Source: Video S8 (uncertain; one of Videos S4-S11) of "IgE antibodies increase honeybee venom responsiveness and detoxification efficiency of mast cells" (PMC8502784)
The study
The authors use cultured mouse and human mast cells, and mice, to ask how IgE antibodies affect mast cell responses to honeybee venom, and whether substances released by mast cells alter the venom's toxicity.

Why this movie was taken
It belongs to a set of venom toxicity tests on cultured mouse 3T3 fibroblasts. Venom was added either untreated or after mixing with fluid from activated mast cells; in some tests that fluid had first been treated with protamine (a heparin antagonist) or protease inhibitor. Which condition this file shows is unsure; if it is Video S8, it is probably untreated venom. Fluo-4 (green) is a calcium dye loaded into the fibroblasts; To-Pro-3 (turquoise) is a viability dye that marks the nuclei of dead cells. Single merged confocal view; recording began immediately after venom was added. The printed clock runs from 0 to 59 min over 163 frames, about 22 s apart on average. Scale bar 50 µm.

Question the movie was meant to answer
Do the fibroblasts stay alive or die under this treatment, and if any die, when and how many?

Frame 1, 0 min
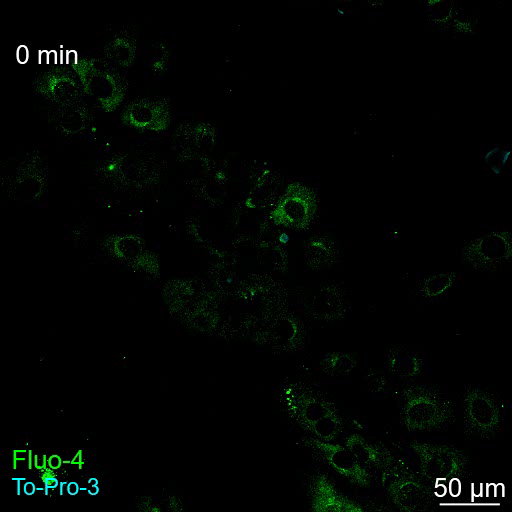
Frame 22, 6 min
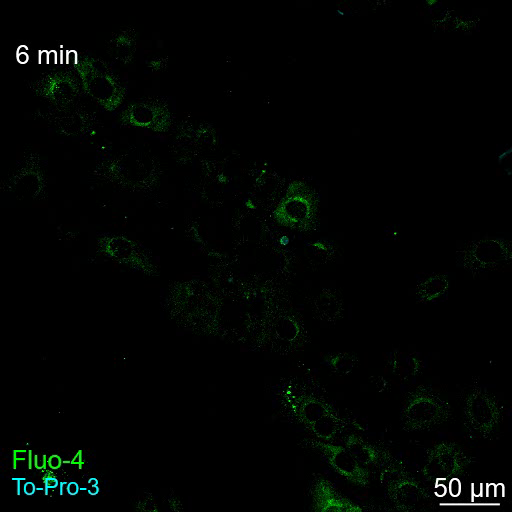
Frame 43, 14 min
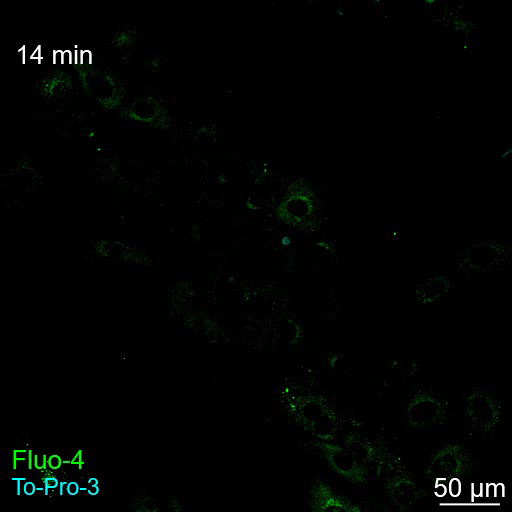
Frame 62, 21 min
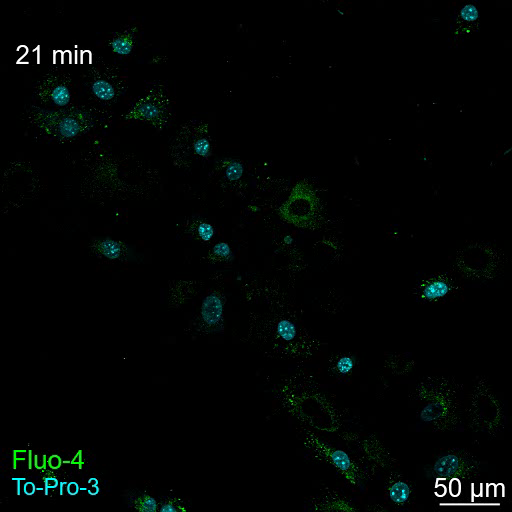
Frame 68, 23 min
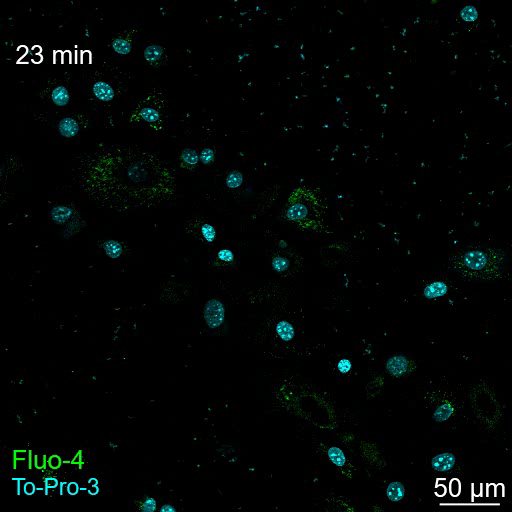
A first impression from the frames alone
Long silent delay followed by near-synchronous membrane failure in separated cells. Seen: for about 19 minutes no intact fibroblast gains To-Pro-3 or sustained Fluo-4, then about 20 nuclei stain by 21 minutes, most within about a minute, with no visible front crossing the field. Cooperative pore formation by membrane-bound melittin or gradual phospholipase A2 damage could set a threshold (inference from known venom actions). Cells of different size and density would be expected to reach a threshold at spread times, so the tight first wave may instead point to an external trigger: mixing, late arrival, release from a complex, or settling of toxin.

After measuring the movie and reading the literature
Venom kills abruptly after long delay, cause unproven
In one well of venom-treated fibroblasts no intact cell took up the death dye for about 20 minutes on the printed clock, then 22 of 42 did so within two minutes; the paper already plots this delay, and late arrival of enough active venom is the favoured but untested cause.

A fibroblast whose membrane fails takes up To-Pro-3 and its nucleus lights. In this movie none of 42 segmented nuclei does so for 57 frames, about 19-20 minutes on the clock. Then 19 stain by frame 62, 31 by frame 70 and all by frame 88; the busiest 1.83 minutes holds 22 of 42. During the wait nuclear dye signal declines and Fluo-4 fades; only the first two cells to die brighten early. Onset does not depend on position, nuclear area or neighbours. The observation holds, but 'near-synchronous' describes only about half the cells.

The file is Video S6, venom mixed with protamine-treated supernatant of activated mouse mast cells, the protamine row of Fig. 4D. The authors say protamine delayed killing and plot the flat line and abrupt rise. The main finding is in print.

What sets the delay cannot be decided here. The deciding tests, a tracer, a mixing control and replicate wells, do not exist in these files. I compared how widely deaths spread in three wells. The interquartile range is 1.7 minutes in S4 (46 nuclei, no delay), 3.2 here (42) and 9.6 in S8 (52, delayed about 28 minutes). S4 and this movie cannot be told apart after alignment (p 0.22), as a late start would predict, but S8 is clearly broader. That counts against a simple time shift as a general rule.

Late effective exposure is still my favoured reading, at about 45%. The delay does not follow chemistry: the mouse control dies at once and protamine waits 20 minutes, while the human control waits 28 and protamine kills at once. Venom was a tenth of the final volume, recording began immediately and no mixing is described. Killing is steep between 10 and 20 µg/ml. One well, S10, starts dying on one side. Against it, this well shows no front, and human and mouse supernatants may differ biologically. Slow release or partial detoxification, close to the authors' view, remains at about 35%, and an intrinsic membrane threshold at about 15%.

Extracellular specks mostly follow the first deaths and are an unlikely trigger.

One caution: Fig. 4E rises near 11 minutes and peaks near 17, against about 20 and 35 on the clock; S8 differs similarly, 18 against 28. The stills agree with the clock. The shape is secure, the absolute delay is not.

Seen: a long silence and an abrupt onset in one well. Untested: its cause.

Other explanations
Slow release from heparin/protamine complexes or partial detoxification bringing free toxin to a shared threshold, about 35%. For: gives field-wide onset without a front; nearest to the authors' reading; S7 shows a genuine gradual course. Against: S8 is a control well yet delayed; S10 with protamine is immediate. Human and mouse supernatants may differ, so this is not decisive.
Intrinsic per-cell threshold (bound melittin or phospholipase damage), about 15%. For: PMC3705284 describes a bound-melittin threshold in liposomes; onset IQR grows with delay over S4, this movie and S8 (1.7, 3.2, 9.6 min). Against: CV 0.10 here would require unusually uniform cells; onset unrelated to nuclear area (p 0.24).
Settling of toxic specks, about 3%. For: specks build up near death time in this protamine movie, fewer in S10. Against: 71 specks when 19 cells are dead, 765 later; S4, S7 and S8 kill without such build-up. Dye-binding material from dead cells with protamine is a likelier origin (inference).
Splice, focus or display artefact, about 2%. Against: regular clock steps, no jump in frame differences at frames 55-62, cells in place. The absolute time scale stays doubtful.

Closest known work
Nearest: PMC8502784 (source, opened), same movie; delay and abrupt population rise plotted and read as partial detoxification. Left as new: per-cell onset (22 of 42 in 1.83 min), no spatial front, and the delay comparison across wells.
PMC5596576 (passages opened): melittin-driven Yo-Pro uptake in mouse macrophages, read every 10 s for 35 min in a plate reader; same membrane-failure assay, but population signal and purified melittin; I did not see its curves.
PMC3705284 (passage opened): melittin solubilises liposomes once bound peptide exceeds a threshold; same idea, not cells.
PMC9431230 (abstract only): single-cell antimicrobial peptide assay in bacteria.

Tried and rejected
Rejected after the check: my own claim that the delay is simply added without changing the spread. It fits S4 versus this movie (KS p 0.22) but S8 breaks it (IQR 9.6 min, p 0.0016 versus this movie). Probability of late exposure lowered from 60% to 45%.
Also: no front (same test positive in S10); no effect of area or neighbours; crowding borderline (p 0.05). No To-Pro-3 creep. Fluo-4 lead over To-Pro-3: median rises about 2-3 frames before staining in 38 usable cells, but per-cell leads are noisy and 12 of 42 show no detectable rise. Specks as cause rejected on timing. Automatic clock reading failed for human movies, so their times use 60 min over 227 frames, which matches displayed clocks. In S8, four early detections (3.5-13.8 min) may include floating debris and were not checked individually. Percentiles in fast wells are limited by frame interval, and S4 had begun dying by frame 2. Plot values read by eye. Literature: 6 short searches.

